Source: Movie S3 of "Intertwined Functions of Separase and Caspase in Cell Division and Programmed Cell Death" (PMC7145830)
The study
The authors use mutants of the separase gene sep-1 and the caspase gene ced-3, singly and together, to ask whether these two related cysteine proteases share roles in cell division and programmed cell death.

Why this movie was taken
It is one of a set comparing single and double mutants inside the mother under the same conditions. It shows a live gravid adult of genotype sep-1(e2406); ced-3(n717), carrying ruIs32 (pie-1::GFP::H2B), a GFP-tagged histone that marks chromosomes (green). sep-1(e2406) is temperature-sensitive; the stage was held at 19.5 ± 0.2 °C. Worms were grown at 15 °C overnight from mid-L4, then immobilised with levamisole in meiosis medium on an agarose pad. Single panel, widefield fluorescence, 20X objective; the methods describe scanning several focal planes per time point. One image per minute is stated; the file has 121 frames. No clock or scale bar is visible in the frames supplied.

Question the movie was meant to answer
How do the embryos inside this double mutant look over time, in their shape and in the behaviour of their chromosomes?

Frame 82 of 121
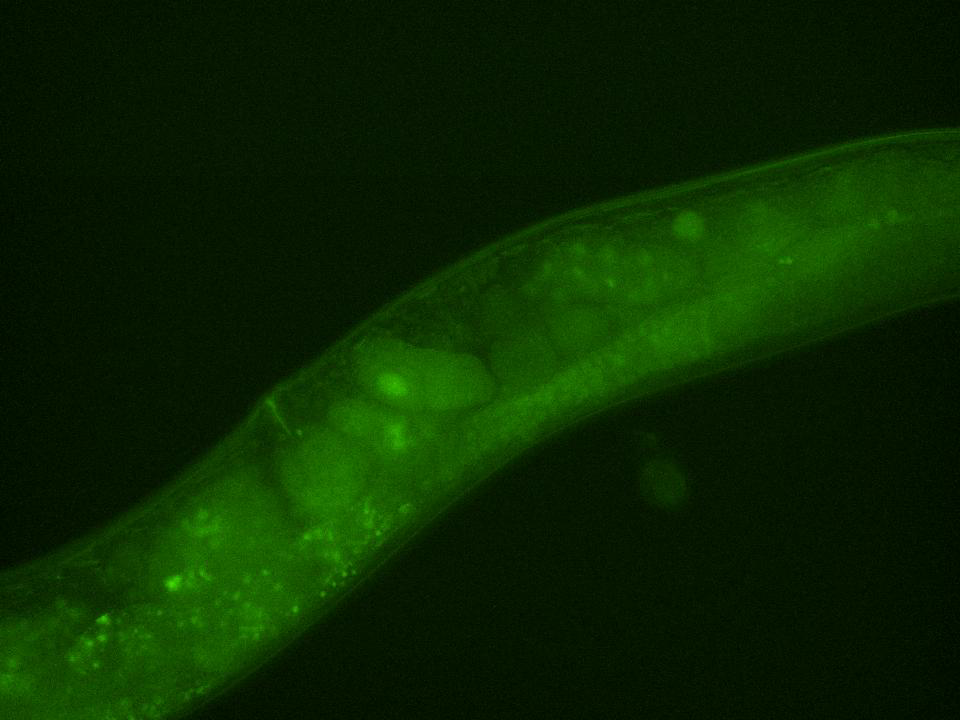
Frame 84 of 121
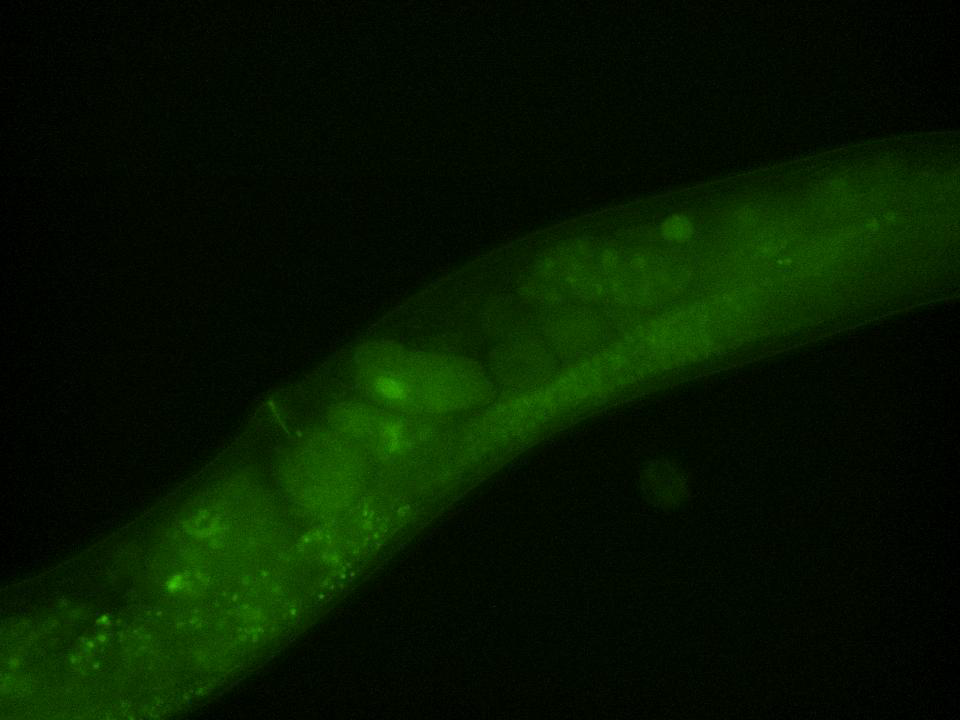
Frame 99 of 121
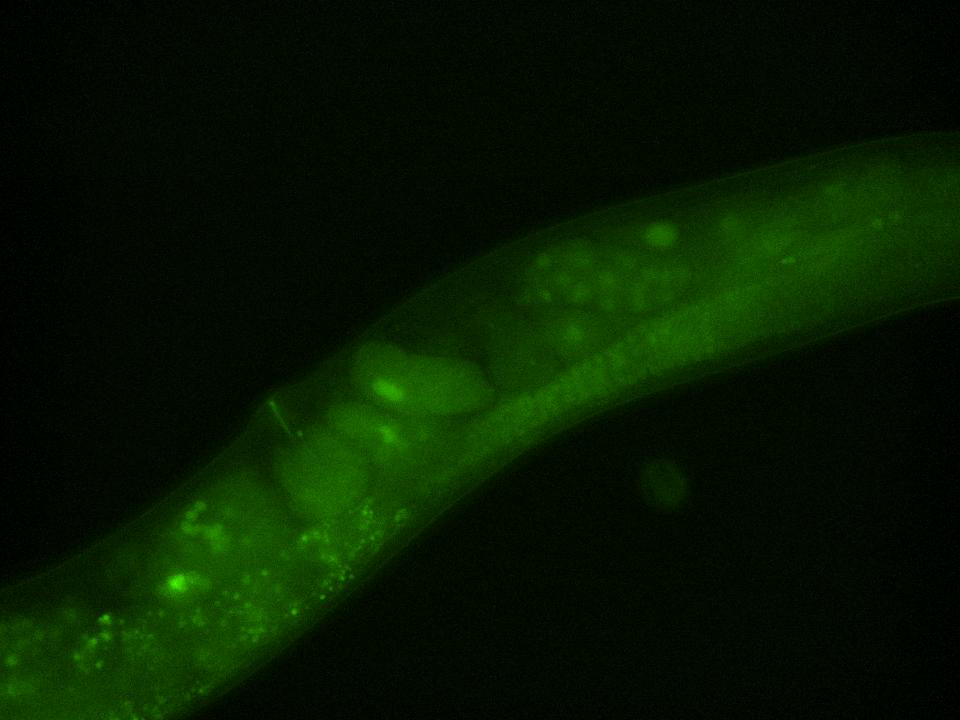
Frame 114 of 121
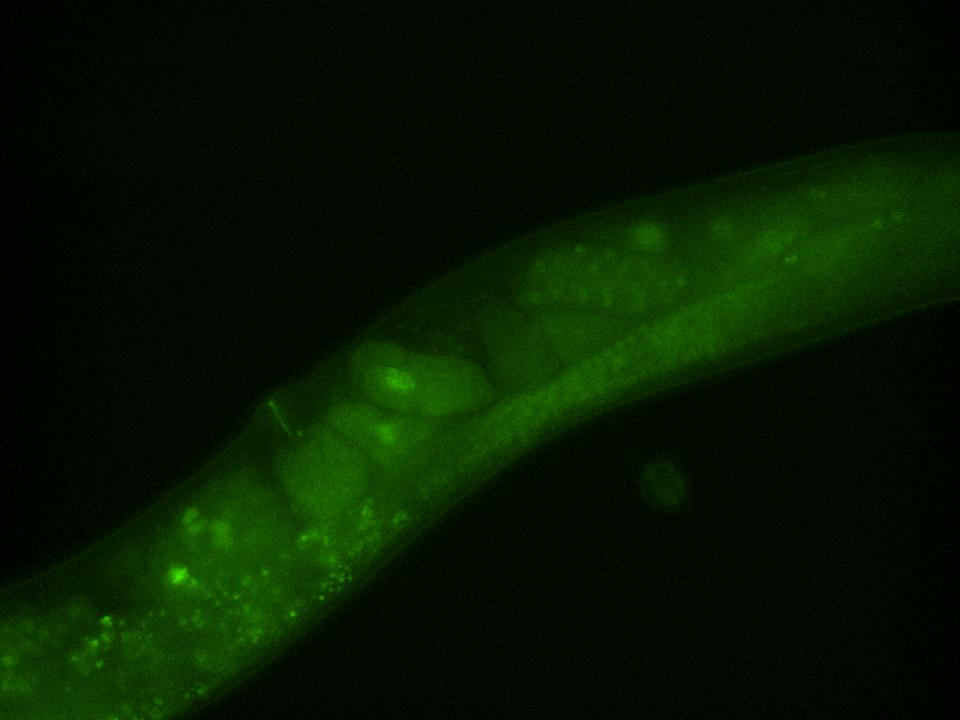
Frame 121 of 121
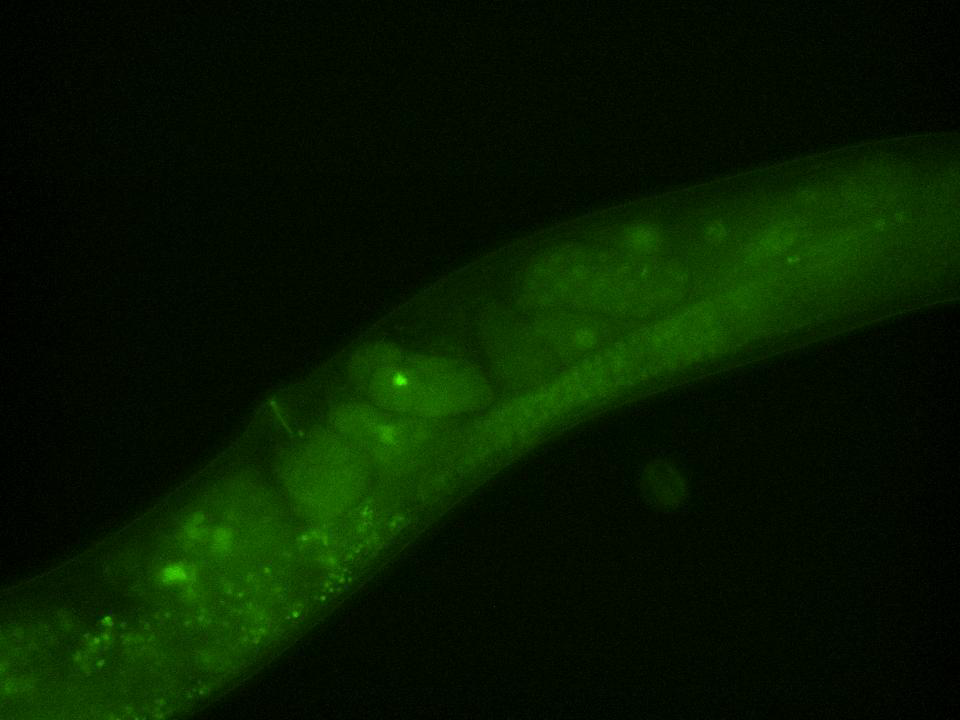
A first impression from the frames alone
Only the third condensation cycle collapses into a tiny, intense body; the first two relax from a coarse state. Seen: in the first two cycles the mass goes from coarse (frame 21; ring-like at 69) to a smooth oval (25; 76-79) with no compact body in the supplied frames. In the third it becomes strands (114), scattered bright pieces (117) and one very small bright spot (121). That spot looks not much larger than the early metaphase figure in the dividing embryo. Inference: earlier cycles may have been abortive prophases without envelope breakdown, with full mitotic entry only at the end. Alternatively the final collapse is pyknosis, a caspase-independent death in this ced-3 background. The small size also sits awkwardly with a heavily replicated chromosome set, unless the plate is seen end-on. This questions the summary's simple reading of repeated failed anaphases.

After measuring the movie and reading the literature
Lone nucleus condenses fully only at the end
In one misshapen worm embryo, a large nucleus became slightly coarse and then smooth again twice over almost two hours, and only in the last minutes did its chromosomes separate into strands and pull into a tight bright clump, which looks more like an ordinary cell division than cell death although death is not ruled out.

What would settle this is missing: no envelope, spindle or death marker, and the film stops 4 frames after the event. It concerns one nucleus in one embryo.

The elongated embryo in this sep-1; ced-3 mother carries one large nucleus. The first reader saw it coarsen and smooth twice, then collapse to a small bright body. Frame by frame this holds. Half-maximum area is 387-601 pixels in frames 1-114; the nucleus then breaks into strands and pieces (115-117) and closes into a body of about 100 pixels that persists in frames 118-121, with doubled contrast and some saturation. No earlier frame measures as compact.

The two earlier episodes are weaker. Normalised texture peaks near frames 10-20 and 64-70 and falls after each. Embryo-edge sharpness does not fall with it, arguing against simple defocus, but texture follows nuclear-rim sharpness (rho +0.54), so local focus or turning of the nucleus may contribute. 'Abortive prophase' is inference.

What is the final body? Two neighbouring divisions serve as controls. A zygote scatters its chromosomes at frame 10, is compact at 11-14 and separates at 15-17. The focal nucleus follows the same order at similar speed, which favours mitotic entry. The signal test is less clean: control nuclei lose 55-63% of their signal as chromosomes gather, the focal one 35%, recovering to 19%, and slow drifts of 23% occur at other times. Focus also improves from about frame 107, which helps reveal strands. Pyknosis remains possible: the body is round, dense and shows no anaphase, and a nucleus in the lower-left embryo stays compact for over 30 minutes. The objection that the spot is too small for a replicated genome is not supported: summed signal is about 5-8 times that of the two control plates, though histone supply may inflate it.

So 'repeated failed anaphases' is not what frames 1-114 of this embryo show; delayed entry fits better. In the lower-left embryo repeated condensation with bridges is seen by eye. Sampled views of three other movies show no counterpart, but none shares the affected condition.

The paper reports deformed embryos with a large DNA mass and bridges, not this time course. Separase depletion is known to give monopolar spindles, delays and successive mitoses in one cell (PMC3722485), so a late mitosis with a ball-like figure is an expected kind of event. Only the reversible coarsening would be new, and it is untested.

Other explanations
1. Pyknosis or caspase-independent death (about 25%). For: round, dense, very bright body; partial signal recovery; movie ends; another nucleus in the lower-left embryo stays compact for over 30 min. Against: resolved strands and pieces come first, in the order and at the pace of a control mitosis; by eye the cell outline does not change (not measured). Not excluded.
2. Focus, rotation or splice artefact creating the spot (<5%). For: focus improves from about 107. Against: gradual over 114-118, persists 4 frames, fourfold area fall; no display-level jump between 113 and 119 (one at 120, after the collapse).
3. Texture episodes 1-2 are local focus or nuclear turning (about 35%). For: low contrast, rim correlation +0.54, embryo shift at 20-23. Against: edge sharpness not reduced when texture fades.
4. Repeated failed mitoses with missed plates in frames 1-114 of this embryo (<5%). Against: one image per minute never shows area below 387 px, whereas the 2 control plates last about 2-4 frames. A failed mitosis before frame 1 is possible. In the lower-left embryo repeated condensation with bridges is seen by eye (23-27 and 69-75; not measured).

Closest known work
Nearest: PMC3722485 (opened by keyword passages). sep-1(RNAi) embryos form monopolar spindles, fail chromosome separation, often fail cytokinesis so that successive mitoses occur in one cell, and have cell-cycle delays. Same: an undivided cell whose chromatin enters mitosis late, with a possible ball-like figure. Differs: RNAi, no ced-3, and no >110-min nucleus coarsening twice before entry in the passages read. Left as new: only that reversible coarsening, in 1 embryo.
PMC7145830 (source, opened): same movie, static description.
PMC4171520 (opened by passages): protease-dead separase; passages read do not describe this.
PMC1635065 (opened by passages): eggshell-less embryos fail polar-body extrusion and polarity; passages read do not report a late collapse.
PMC1343549 (hit only): anoxia arrests blastomeres in interphase, prophase or metaphase; a possible mounting-stress effect, untested.
PMC10355831, PMC4521082 (hits only): envelope breakdown and condensation in C. elegans embryos.
Searches 25, 26 and 31-35 gave no title or opening on reversible prophase in sep-1 embryos.

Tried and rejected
Single-frame glitch, splice or display-scaling origin of the spot: rejected. A missed compact plate in frames 1-116: rejected by area in every frame and by viewing most of them. Whole-embryo defocus as the cause of smoothing: not supported, but local focus remains. The signal drop as proof of envelope breakdown: not accepted, because it partly recovers and slow drifts of 23% occur elsewhere. The spot being too small for a replicated set: not supported by summed signal. S4 bright nucleus as a counterpart: rejected, looks like oocyte maturation. Absolute ploidy from GFP: not attempted.

